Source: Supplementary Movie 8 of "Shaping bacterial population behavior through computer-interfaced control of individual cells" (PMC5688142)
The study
The authors grow single Escherichia coli cells in narrow microfluidic channels ("mother machine"), measure fluorescence every 6 min, and let a computer send each cell its own light: green switches a CcaSR-controlled gene on, red switches it off.

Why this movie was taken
Each cell carries a part-biological, part-digital feedback circuit. Its measured Cerulean CFP feeds a virtual inhibitory signal in software; above a threshold the cell gets red light, otherwise green. Here four cells are linked in a ring: at each step, an amount equal to 10% of a cell's virtual signal is added to one neighbour and removed from the other. Upper panels (cells 1-4): greyscale CFP images of each cell's measurement region, about 2.6 x 5.2 µm; brighter means more CFP. Parts of other cells may enter a region. Lower plot: CFP (a.u.) against time, line colours matching the cell labels. Printed clock 0-1200 min; 201 frames, about 6 min apart. Light stimuli and virtual signal are not shown.

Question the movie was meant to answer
How does CFP change over time in each cell, and how do the four time courses relate under this coupling?

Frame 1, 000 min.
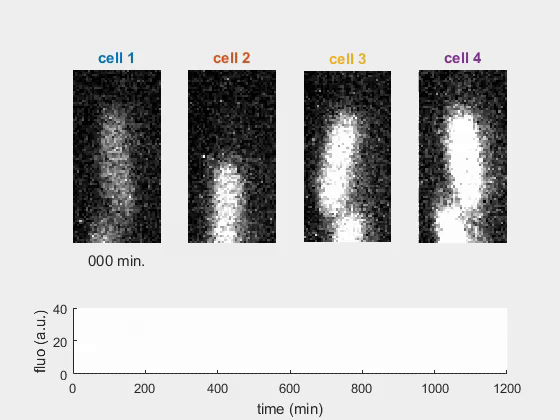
Each of these E. coli cells is half of a feedback loop. In the CcaSR system, known from other work, green light drives the sensor kinase CcaS to phosphorylate CcaR, which then activates the target promoter; red light reverses this (PMC8256508). Here the output is Cerulean CFP. Software converts each cell's CFP into a virtual inhibitor, and once that passes threshold the cell receives red light. CFP must be transcribed, translated and matured before it is seen, and, being a generally stable protein, it probably disappears mainly by dilution as the cell grows and divides. Repression therefore acts late and clears slowly, the ingredients of an oscillator. The ring is two-handed: each cell's inhibitor raises that of one neighbour, pushing it toward red light, and lowers that of the other, favouring green. The experiment asks whether four physically separate cells come to pulse in an ordered relation.

At the start the cells hold very different CFP stores: cell 1 is dim, cell 2 intermediate, and cells 3 and 4 bright, although display saturation prevents a firm ranking of those two. Adjacent cells entering the regions of 3 and 4 are also bright, consistent with inherited CFP or shared light history. The plot is still empty, so one snapshot cannot show whether any cell is making CFP or diluting it.

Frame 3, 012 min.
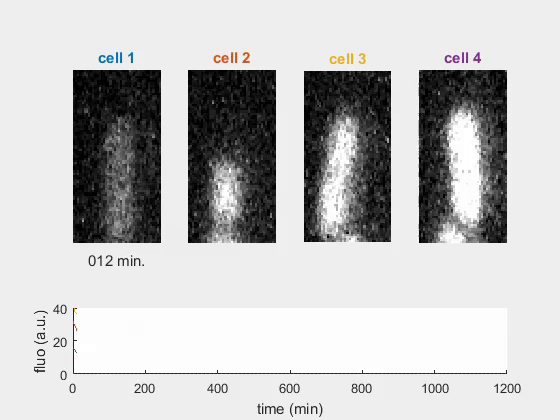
Cells 1, 2 and 3 are losing CFP concentration, which fits growth diluting the existing protein faster than synthesis replaces it. Over 12 min their traces slip from about 15 to 13, 30 to 26 and 40 to 36. Cells 3 and 4 lengthen by about 15 to 20% and push their neighbours toward the edge of the measured region; in cell 3 that growth is comparable to the CFP loss. Cell 2's signal now has a dim gap where it had been continuous, probably a division or a separating neighbour.

Cell 4 remains saturated and shows no trace within the plotted range, so it probably starts above 40 and is the brightest, though its direction is unclear. The shared decline does not prove that all three receive red light: a cell newly switched to green would also keep diluting until fresh CFP is made and matures. Nothing yet shows coupling.

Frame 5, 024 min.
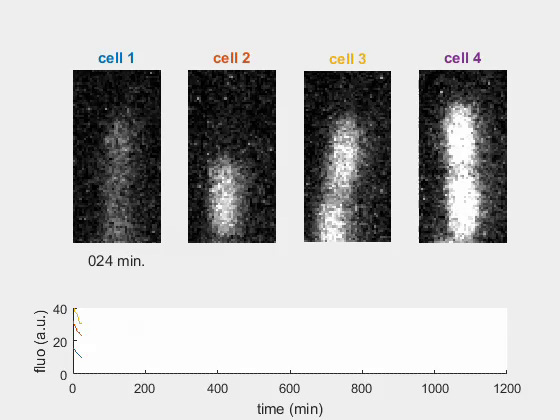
Growth keeps thinning out the CFP in cells 1, 2 and 3, with no clear sign of renewed synthesis. Their traces reach about 10, 23 and 30. Cell 1 has lost roughly a third of its starting level, whereas cells 2 and 3 have each lost about a quarter, so cell 1 is probably making very little CFP or growing faster. Cell 3's fall pauses in the last step, but one point could simply reflect remeasurement as the cell divides.

Cell 4 develops a dim waist near its middle, and cell 3 a weaker one, probably where septa are separating daughters. Division itself splits protein and volume together, so the dilution comes from elongation. Cell 2 lengthens by about a quarter and displaces the material beyond its earlier gap, supporting separation there. Cell 4 stays saturated and off the plot, and coupling remains untested while the three measurable cells only decline.

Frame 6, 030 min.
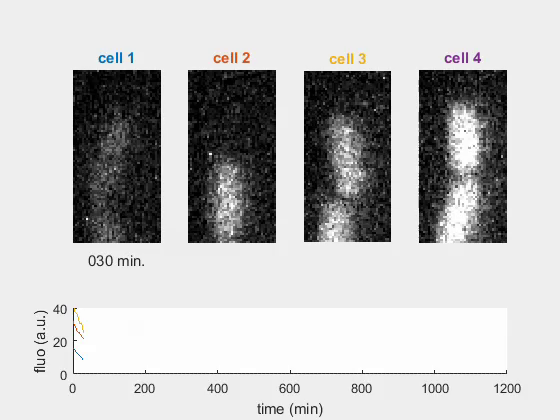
Cells 3 and 4 are now completing division. The dim waists of the previous frame have become clear gaps, and the two halves of each now sit out of line, as daughters do once a finished septum no longer holds them rigidly together. This supports the earlier reading of those waists as septa.

CFP continues to fall in the three measurable cells, to about 9, 21 and 25. Cell 3's sharp drop cancels its brief pause, so that pause was probably measurement scatter around division rather than new synthesis. Cell 3 has now lost nearly as large a fraction as cell 1, about 40%, which weakens the earlier suggestion that cell 1 differs from it. Both would halve in roughly 40 to 45 min, plausible for dilution by growth with little synthesis. Cell 2, down about 30%, may grow more slowly or retain some production. Cell 4 remains saturated and off the plot.

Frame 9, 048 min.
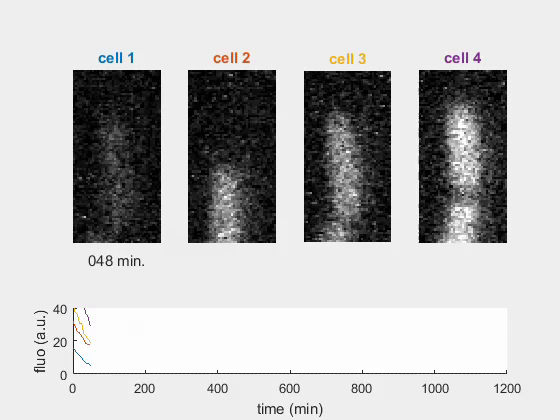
Growth is still diluting CFP faster than the cells replace it, and cell 4 now clearly does the same: its trace enters the plotted range near 38 at 36 min and reaches about 29, while its saturated image fades. The daughter retained in cell 3's region lengthens by roughly a third as its CFP falls from about 25 to 19, close to what dilution with little synthesis predicts. Cell 4's daughter also elongates, and both push their sisters farther toward the edge of the region.

Cell 1 reaches about 5, a third of its starting value, whereas cell 3 retains about half. That revives the idea that cell 1 grows faster or makes less CFP, although background subtraction matters more at such low signal.

Cell 2 levels off near 17 to 18 in the last step. Synthesis may be starting to balance dilution, but cell 3's earlier pause did not last, so this needs more points. The four traces mainly share a decline from different starting levels, which is not yet evidence of coupling.

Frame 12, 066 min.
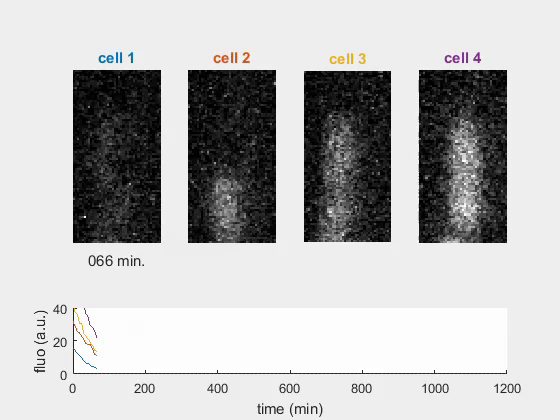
All four cells are still emptying their CFP by growth, and none shows sustained new synthesis. Cell 4 shows this most cleanly: its retained daughter lengthens by about a third over these 18 min, nearly pushing its sister out of the region, while its CFP falls from about 29 to 22, the drop that dilution alone would give. Cell 3 also reaches the edge of its region as it falls from about 19 to 13.

Cell 2's levelling-off did not last. It drops to about 11, so that pause was probably measurement scatter or a brief contribution from synthesis. Since the start, cells 2 and 3 have halved roughly every 40 to 45 min, which also weakens the idea that cell 2 grows more slowly or keeps producing CFP.

Cell 1, near 3, is almost at background, so its proportional loss is now uncertain. The traces are drawing closer in absolute terms, as exponential dilution from unequal starts predicts without any coupling.

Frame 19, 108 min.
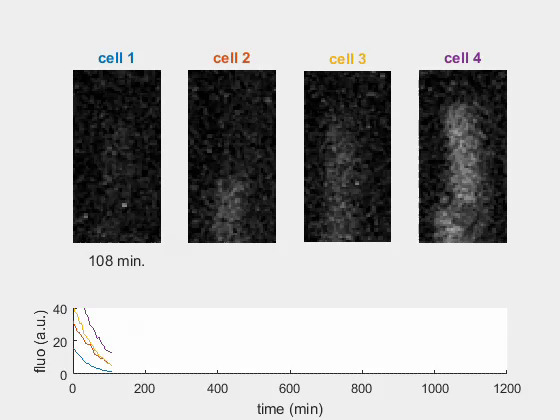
The cells keep diluting old CFP, and cell 4 now gives an independent check on that reading. After dividing near 30 min, its lineage forms a new septum, and daughters stand apart again by about 78 min. That cycle of roughly 45 min matches the earlier CFP halving time, as expected when a stable protein is lost mainly by growth.

Cell 4 falls from about 22 to 13, flattening slightly at the end. Its new daughter lengthens by about 30% from 84 to 108 min, which alone explains most of the loss over that time, so the flattening is not yet evidence of synthesis. Cell 3 also separates from a sister by about 84 min and drops to about 5, meeting cell 2 near 5 to 6.

Cell 1 is down to about 1 without recovering. Low CFP has therefore not yet brought visible re-expression; probably its virtual inhibitor still holds the promoter off, or green-induced CFP has not yet matured. The shared decline still does not require coupling.

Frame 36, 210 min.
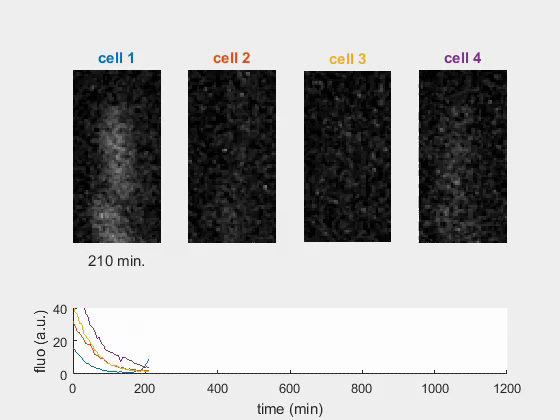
Cell 1 has switched its promoter back on, the first clear re-expression in the movie. After staying near 1 until about 180 min, its CFP climbs to about 9 by 210 min. Synthesis must therefore now far outpace dilution. The adjacent cell in its region brightens too, probably a sister that inherited the new CFP or shared the light. Software probably let cell 1's virtual inhibitor fall below threshold and gave it green light, with the visible rise trailing that switch while CFP was made and matured.

Cells 2 and 3 dilute to about 2 without recovering. Cell 4 falls from about 13 to 4; its brief dip at 132 min is a focus lapse, since the cells still visible blur and dim together and recover in the next image. Its daughters separate again by about 144 min, some 60 min after the previous separation, and its CFP now halves in 55 to 60 min. The longer cycle and slower loss agree, so slower growth explains the change without new synthesis.

Cell 1 started lowest and recovers first, as independent feedback loops could also produce, so this does not yet demonstrate coupling.

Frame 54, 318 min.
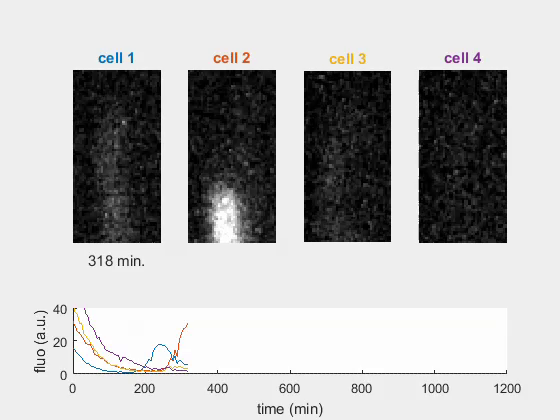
Cell 1 completes its first feedback pulse as cell 2 begins a larger one. Cell 1's CFP peaks near 18 around 240 min, then falls to about 6 by 318 min. It halves roughly every 45 min, near the earlier growth-driven rate, so synthesis has probably almost stopped. The likely cause is that its new CFP raised the virtual inhibitor past threshold and brought red light.

Cell 2 turns on at about 250 min and reaches 31, still climbing. The sharp dips at 276 and 288 min strike cells 1 and 2 together, so they are focus lapses rather than changes in expression. The bright cell lies mostly beyond its region, showing only one pole, so whether it is the original cell or a displaced relative is uncertain.

Cell 3 emerges faintly at almost the same time as cell 2 but makes only a weak pulse, to about 4 or 5, and slips back, perhaps a brief green period. Cell 4 stays near 2. Cell 2's rise as cell 1 declines suggests staggered phases, but unequal starting levels and noise could give one such sequence without coupling.

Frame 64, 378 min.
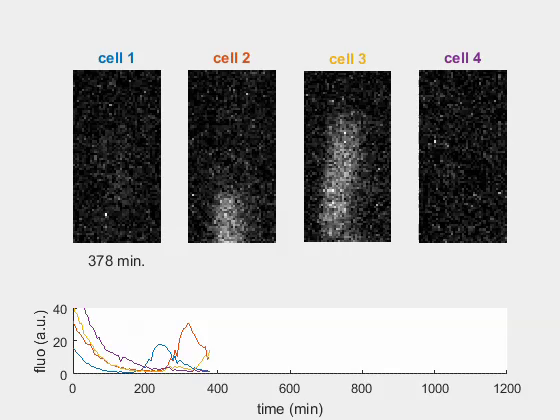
Cell 3 is now switching its promoter on as cell 2's pulse is being diluted away. Cell 2's CFP peaks at about 31 near 320 min and falls to about 16 by 360 min, roughly the earlier growth-driven halving time. Its synthesis has therefore probably been shut down, most likely by red light. The sudden drop to near 10 at 372 min is mainly a focus lapse, because cell 3 blurs and dips with it although cell 3 is making CFP.

Cell 3 rises from about 2 near 340 min to about 14. It separates from a sister by 360 min and then lengthens by roughly a third in 18 min, so synthesis must outpace considerable dilution. Its earlier weak rise now looks like a false start. Cells 1 and 4 are near 1 to 2.

Sustained rises have begun in the order 1, 2, 3, roughly 65 and 90 min apart. That suits a ring in which each cell holds one neighbour back and releases the other, but the starting CFP levels had the same order, so inherited timing could also explain it.

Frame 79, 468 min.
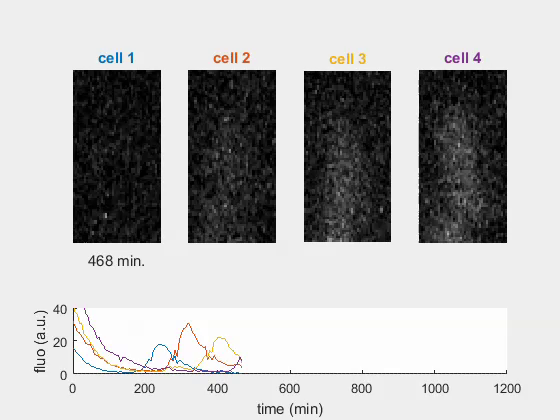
Cell 4 is now taking its turn: it switches its promoter on while cell 3's pulse dilutes away. Cell 4's CFP leaves its baseline of 1 to 2 near 435 min and reaches about 10. The dip at the last point is not a peak, because all three visible cells lose focus and dim together. Cell 3 peaks near 22 around 405 min, separates from a sister by 402 to 408 min, then falls to about 10 by 462 min. Past its crest it halves in roughly 40 to 45 min, so its synthesis has probably been largely shut off, as in cells 1 and 2.

Cell 2 drops to about 5. A dim cell reoccupies its region by 456 min, perhaps the displaced one sliding back. Its slight accompanying uptick therefore need not be synthesis.

Pulses have now begun in the order 1, 2, 3, 4, some 65 to 95 min apart, with little overlap in their rising phases. Cells 2 and 3 had similar low CFP before firing, so a hidden variable, probably virtual inhibitor, sets the delay. Starting levels could still explain this first round; cell 1, near zero, must fire next for the ring to close.

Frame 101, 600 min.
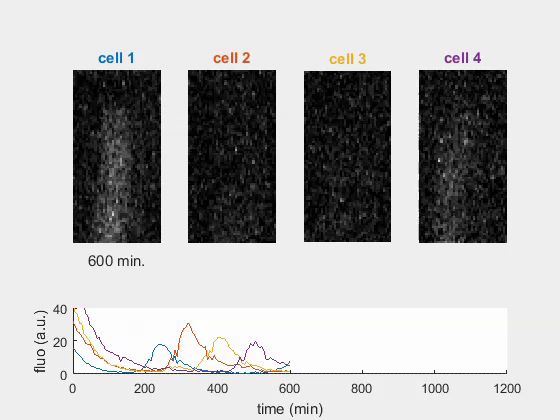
Cell 1 is switching its promoter on for a second time as cell 4's pulse dilutes away, so the firing order closes on itself: 1, 2, 3, 4, 1. Cell 4's dip at 468 min did not mark a peak: its CFP climbs on to about 20 near 505 min, then falls to about 5. That averages a halving roughly every 50 min, as expected if red light has largely stopped synthesis. The abrupt loss just before 534 min is too fast for dilution and is probably partly measurement, since the cell looks blurred then.

Cell 1 leaves baseline near 555 to 560 min and reaches about 7, some 370 min after its first onset. This last step took about 120 min, longer than the 65 to 95 min before it. Cells 2 and 3 sink to about 1, and cell 2's earlier uptick did not become a pulse.

Starting CFP alone no longer readily explains cell 1's timing. An uncoupled oscillator would also fire again, but in the companion recording uncoupled cells do so about every 200 min, roughly half this interval. The coupling has therefore probably slowed the cycle. A second round with maintained spacing would be stronger evidence.

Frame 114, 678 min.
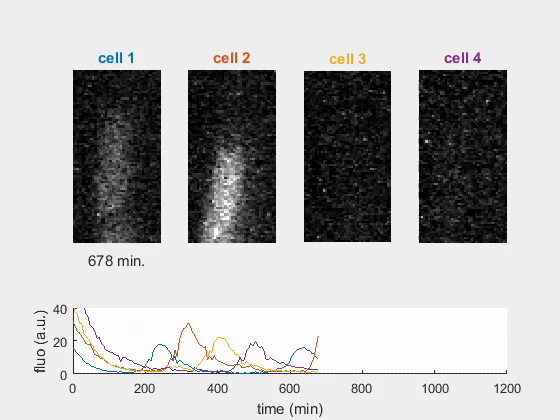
Cell 2 is firing its second pulse just as cell 1 finishes making CFP, so the second round follows the first round's order. Cell 1 climbs from about 7 to 16 near 640 min and separates from a sister by 636 min. It then falls to about 9, halving in roughly 40 to 45 min. That is near growth dilution, so red light has probably already cut synthesis. Its two peaks are about 400 min apart.

Cell 2 stays near 1 until about 645 min, then reaches about 9 by 666 min and 23 by 678 min. More of the cell has slid into the region, which may steepen the trace, but its body also brightens strongly, so synthesis is real.

Cell 2 starts about 85 min after cell 1, close to the first round's spacing, while cell 3, with similarly low CFP, stays silent. This favours coordinated timing, though uncoupled cells with similar periods could hold their spacing for one cycle. Cell 4 dilutes to about 2 to 3.

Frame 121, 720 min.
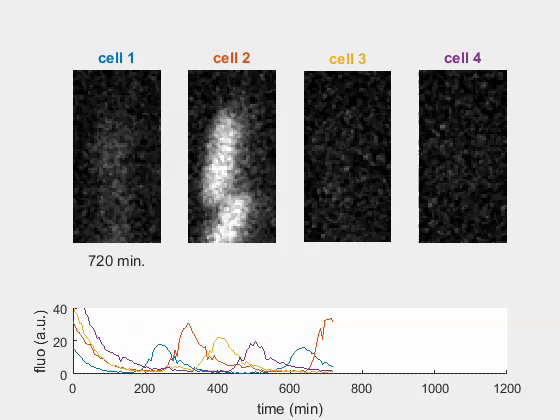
Cell 2's second pulse is reaching its crest, where CFP synthesis and maturation roughly balance dilution by growth. Its CFP rises from about 23 to 32 by 696 min, then holds near 32 to 34. The dip to about 21 at 690 min coincides with a blurred cell and reverses at once, so it is a focus effect, not repression. Cell 2 divides during the plateau: a continuous rod at 708 min becomes two offset, equally bright daughters by 714 min. Splitting protein and volume together, division leaves concentration almost unchanged. Red light may already be on, with earlier-made CFP still maturing, but the last slight fall is too small to confirm shutdown.

Both of cell 2's pulses exceed 30, whereas cell 1's reach only 16 to 18, so amplitude seems to differ between cells, perhaps through expression strength or how long green light lasts. Cell 2's crests are about 390 min apart, close to cell 1's 400, so their spacing has held. Cell 1 dilutes to about 4. Cells 3 and 4 stay near 1 to 2, with cell 3 next if the order continues.

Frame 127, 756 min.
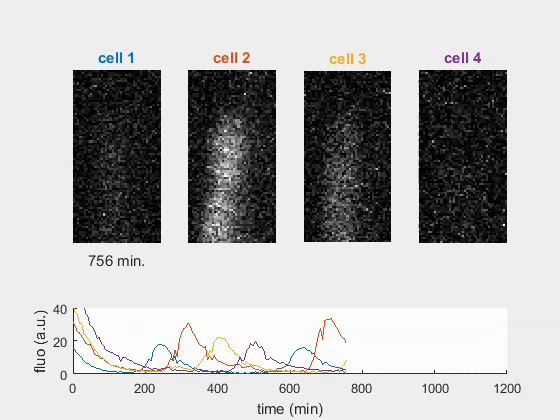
Cell 3 is switching its promoter on for the second time while cell 2, now past its crest, dilutes its CFP away. Cell 3 stays near 1 until about 735 min, then reaches about 8. Its body brightens along its length as far as the region's edge, so new CFP is outpacing growth. The light change that started this probably came earlier, hidden by expression and maturation delays.

Cell 2 falls from about 33 to 19 or 20, halving in roughly 45 to 50 min. Its retained daughter lengthens by at least a third and pushes its sister out of the region, so growth explains much of the loss. The shutdown left open at 720 min is now well supported, most likely by red light.

Cell 3 starts about 90 min after cell 2 and 395 min after its own first onset. Cells 1, 2 and 3 have thus repeated at 375 to 395 min with their spacing largely kept. This strengthens the case for coordination, though similar uncoupled periods remain possible. Cell 4, still near 1 to 2, is next if the order holds.

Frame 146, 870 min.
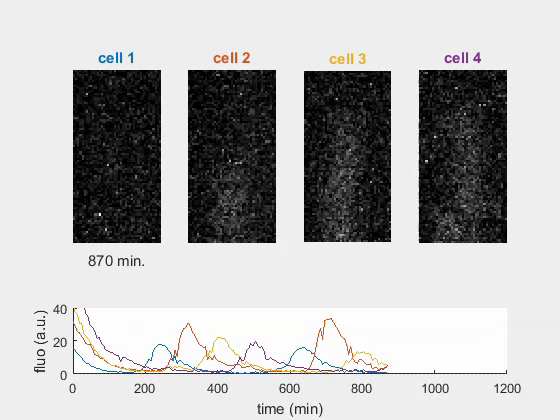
Cell 4 appears to be switching its promoter back on as cell 3's pulse dilutes away, so the second round keeps the order 1, 2, 3, 4. Cell 4 stays near 1 to 2 until about 855 min, then reaches about 4 or 5. Its body emerges from background together with an adjacent cell, probably a relative sharing the same light, but the rise still rests on only a few points.

Cell 3 levels off near 13 from about 785 to 825 min as synthesis and dilution balance, then falls to about 5, consistent with red light having cut synthesis; focus lapses at 828 and 846 min make that fall look stepped. Its crests lie about 395 min apart, yet this one is well below the earlier 22, so timing repeats better than amplitude.

Cell 2 divides by 768 min, and by 774 min its retained daughter has been displaced to the region's edge, which explains much of the abrupt drop there. Its late uptick comes as it slides back, so it need not be synthesis. Cell 1 is near zero.

Cell 4 starts about 120 min after cell 3, against 95 before: the order holds, but the spacing is not rigid.

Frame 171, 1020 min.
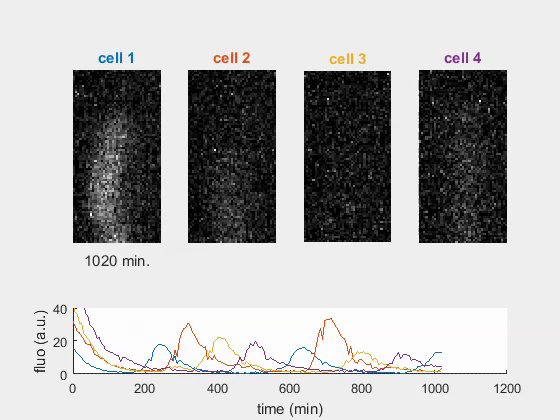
Cell 1 has switched its promoter on for a third time, closing the ring's order again, 1, 2, 3, 4, 1. Its CFP leaves baseline near 935 to 940 min, about 380 min after its last onset, and reaches about 13 by 1010 min, where synthesis now seems to balance dilution. Its whole body brightens as the trace climbs.

Cell 4's tentative rise was real: it crests near 13 from about 900 to 920 min, roughly 400 min after its previous crest, interrupted only by a one-frame focus lapse at 906 min. It then falls to about 6 by 966 min, roughly at growth dilution, so red light has probably cut synthesis. After that its decline slows, perhaps through slight residual expression or slower growth; the lower reading at 972 min is another blurred frame.

Cell 1 follows cell 4 by only about 80 min, against 120 before. Cell 4's late onset therefore did not push cell 1 back, so the ring is not a simple relay in which each firing triggers the next. Coupling might adjust hidden phases, although this recording alone cannot exclude independent cells with similar periods.

Cell 3 sits near 1. Cell 2, having sunk to 1 to 2, shows a faint body and an uptick to about 3, possibly its next pulse.

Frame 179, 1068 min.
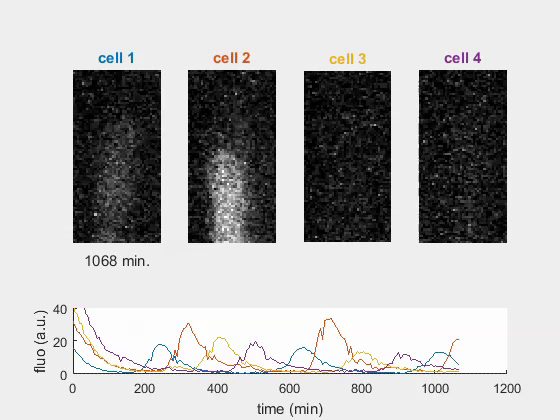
Cell 2 is firing its third pulse while cell 1's third pulse is diluted away, so the uptick at 1020 min was real. Cell 2's CFP climbs from about 3 to 18 by 1050 min, then more slowly to about 21. Its pole stays at nearly the same place from 1038 min onward while the body keeps brightening, so this is new synthesis rather than the cell sliding into its region. The late slowing is partly expected, because dilution removes more protein per minute as CFP accumulates; reduced synthesis may contribute, but no crest is established yet.

Cell 1 holds near 13 until about 1026 min, then falls to about 6, halving in roughly 40 min. Red light has probably largely stopped its synthesis.

Cell 2 starts about 370 min after its last onset and 75 min after cell 1, against 65 to 90 in earlier rounds. This pair has not drifted apart over three rounds, which favours coordination, though this recording alone cannot exclude closely matched independent periods. Cell 4 sinks to about 2 to 3, and cell 3, next in order, remains silent near 1.

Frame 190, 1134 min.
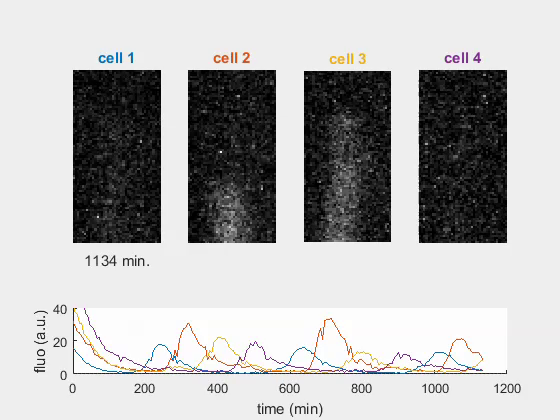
Cell 3 is switching its promoter on for the third time as cell 2's pulse passes its crest and dilutes away. Cell 3's CFP leaves baseline near 1090 min and reaches about 9, and its body emerges along its length, so new synthesis is outpacing growth. Cell 2 crests near 21 to 22 around 1070 min and falls to about 9, halving in roughly 45 to 50 min. That fits red light having largely stopped synthesis, but its pole also slips toward the region's edge, which probably makes the decline uneven.

Cell 3 starts about 75 to 80 min after cell 2, against 85 to 90 in earlier rounds. Its latest interval is about 360 min. The previous one, 380 to 395 min, is less certain because cell 3's first pulse grew out of its weak false start, so the cycle has shortened only slightly, if at all, and its place behind cell 2 holds. That supports phase coordination, though noise or similar independent periods could still explain it on this recording alone.

Cell 2's third crest falls well below its earlier 30 or more, so amplitude is less fixed to each cell than I suggested. Cells 1 and 4 sit near 2; cell 4 should follow if the order holds.

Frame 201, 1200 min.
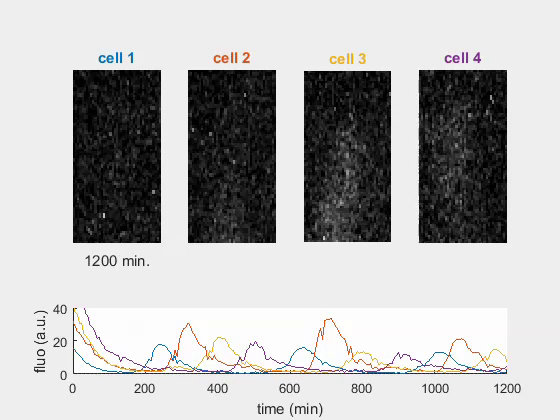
Cell 4 seems to be starting its third pulse as cell 3's third pulse passes its crest. Cell 4's CFP rises from near 2 to about 4 after roughly 1190 min, and its body emerges faintly in the last two images even though the final one is blurred. This looks like early synthesis, though the recording ends before it becomes a full pulse. Cell 3 crests near 15 around 1170 min and falls to about 11 by 1194 min, as dilution after a probable switch to red light would give; the last step to about 8 is mainly that blur. Cell 2, near the region's edge, dilutes to about 3, and cell 1 stays low.

If cell 4's onset holds, it trails cell 3 by about 100 min, against 95 and 120 before, so it may have regained its place after running late, though this rests on two frames. The cells thus follow one another by about a quarter of a roughly 380 min cycle over three rounds. In the companion recording of uncoupled cells, the same circuit repeats about every 200 min and the order drifts. That comparison makes coupling the likely cause of both the quarter-cycle order and the slow rhythm, although each condition is a single group of four cells.

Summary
Each E. coli cell makes CFP under CcaSR control, and software turns that CFP into a virtual inhibitor that decides between green and red light. Growth removes the protein. From 0 to about 180 min, all four cells mainly dilute inherited CFP, halving roughly every 40 to 60 min, while their daughters elongate and separate. The promoters then switch on in turn: cell 1 near 185 min, cell 2 near 250, cell 3 near 340, after a weak false start, and cell 4 near 435. Each pulse crests after about 50 to 80 min and then falls at close to the growth-dilution rate, so red light has probably stopped most synthesis. The second round begins near 555, 645, 735 and 855 min, and the third near 940, 1015, 1090 and, tentatively, 1190. Full crests in each cell repeat every 360 to 410 min. Crests range from about 13 to 34, so timing is steadier than amplitude. Several one- or two-frame dips, as at 132, 276, 468 and 690 min, are focus lapses.

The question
CFP in each cell falls from its starting level and then pulses repeatedly, with long low intervals between pulses. The four time courses are staggered in the order 1, 2, 3, 4 by about 60 to 125 min, on average a quarter of the roughly 380 min cycle; cells 1 and 3, and 2 and 4, are therefore nearly opposite in phase. The 468 min plot shows the first sequence, with cell 4's pulse just begun; 756 min shows the order repeating through cell 3; 1200 min shows three rounds, with cell 4's last pulse only starting. This movie alone cannot show that coupling causes the order, because light and virtual signal are hidden and unequal starting levels could have set the first round. The companion movies supply the contrast: uncoupled cells repeat about every 200 min and drift in phase, and positively coupled cells pulse nearly together about every 190 min. The ring is therefore the likely cause of the quarter-cycle order, though each condition is one group of four cells.

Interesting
1. Phase seems to survive division. A 380 min cycle spans about eight CFP halvings, and cell 2 divides at its 714 min crest without restarting its pulse. The software's virtual inhibitor probably carries the memory. I am fairly confident. Test: reset the virtual signal at chosen divisions and measure the phase shift.

2. The ring's cycle is nearly twice as long as that of uncoupled or positively coupled cells. With neighbours a quarter cycle ahead and behind, adding one signal and removing the other gives a net input a quarter cycle out of step with the cell's own signal, which could slow the rhythm and order it. The period difference is clear; the cause is a guess. Test: vary the 10% transfer, or reverse its direction, and see whether period and order follow.

3. Amplitude and timing look partly separable. Cell 2 makes the largest pulse in each round, yet its third reaches only about 22 after 34, with little change in spacing. Expression capacity, growth or movement out of the region could contribute. Likewise, cell 4 starts late near 855 min, yet cell 1 follows on schedule and cell 4 may regain its place near 1190 min, which hints at phase correction rather than a relay. Confidence in that is low, since cell 4's last onset rests on two frames. Test: add a constitutive reporter, track whole cells, and delay one cell deliberately with coupling on and off.

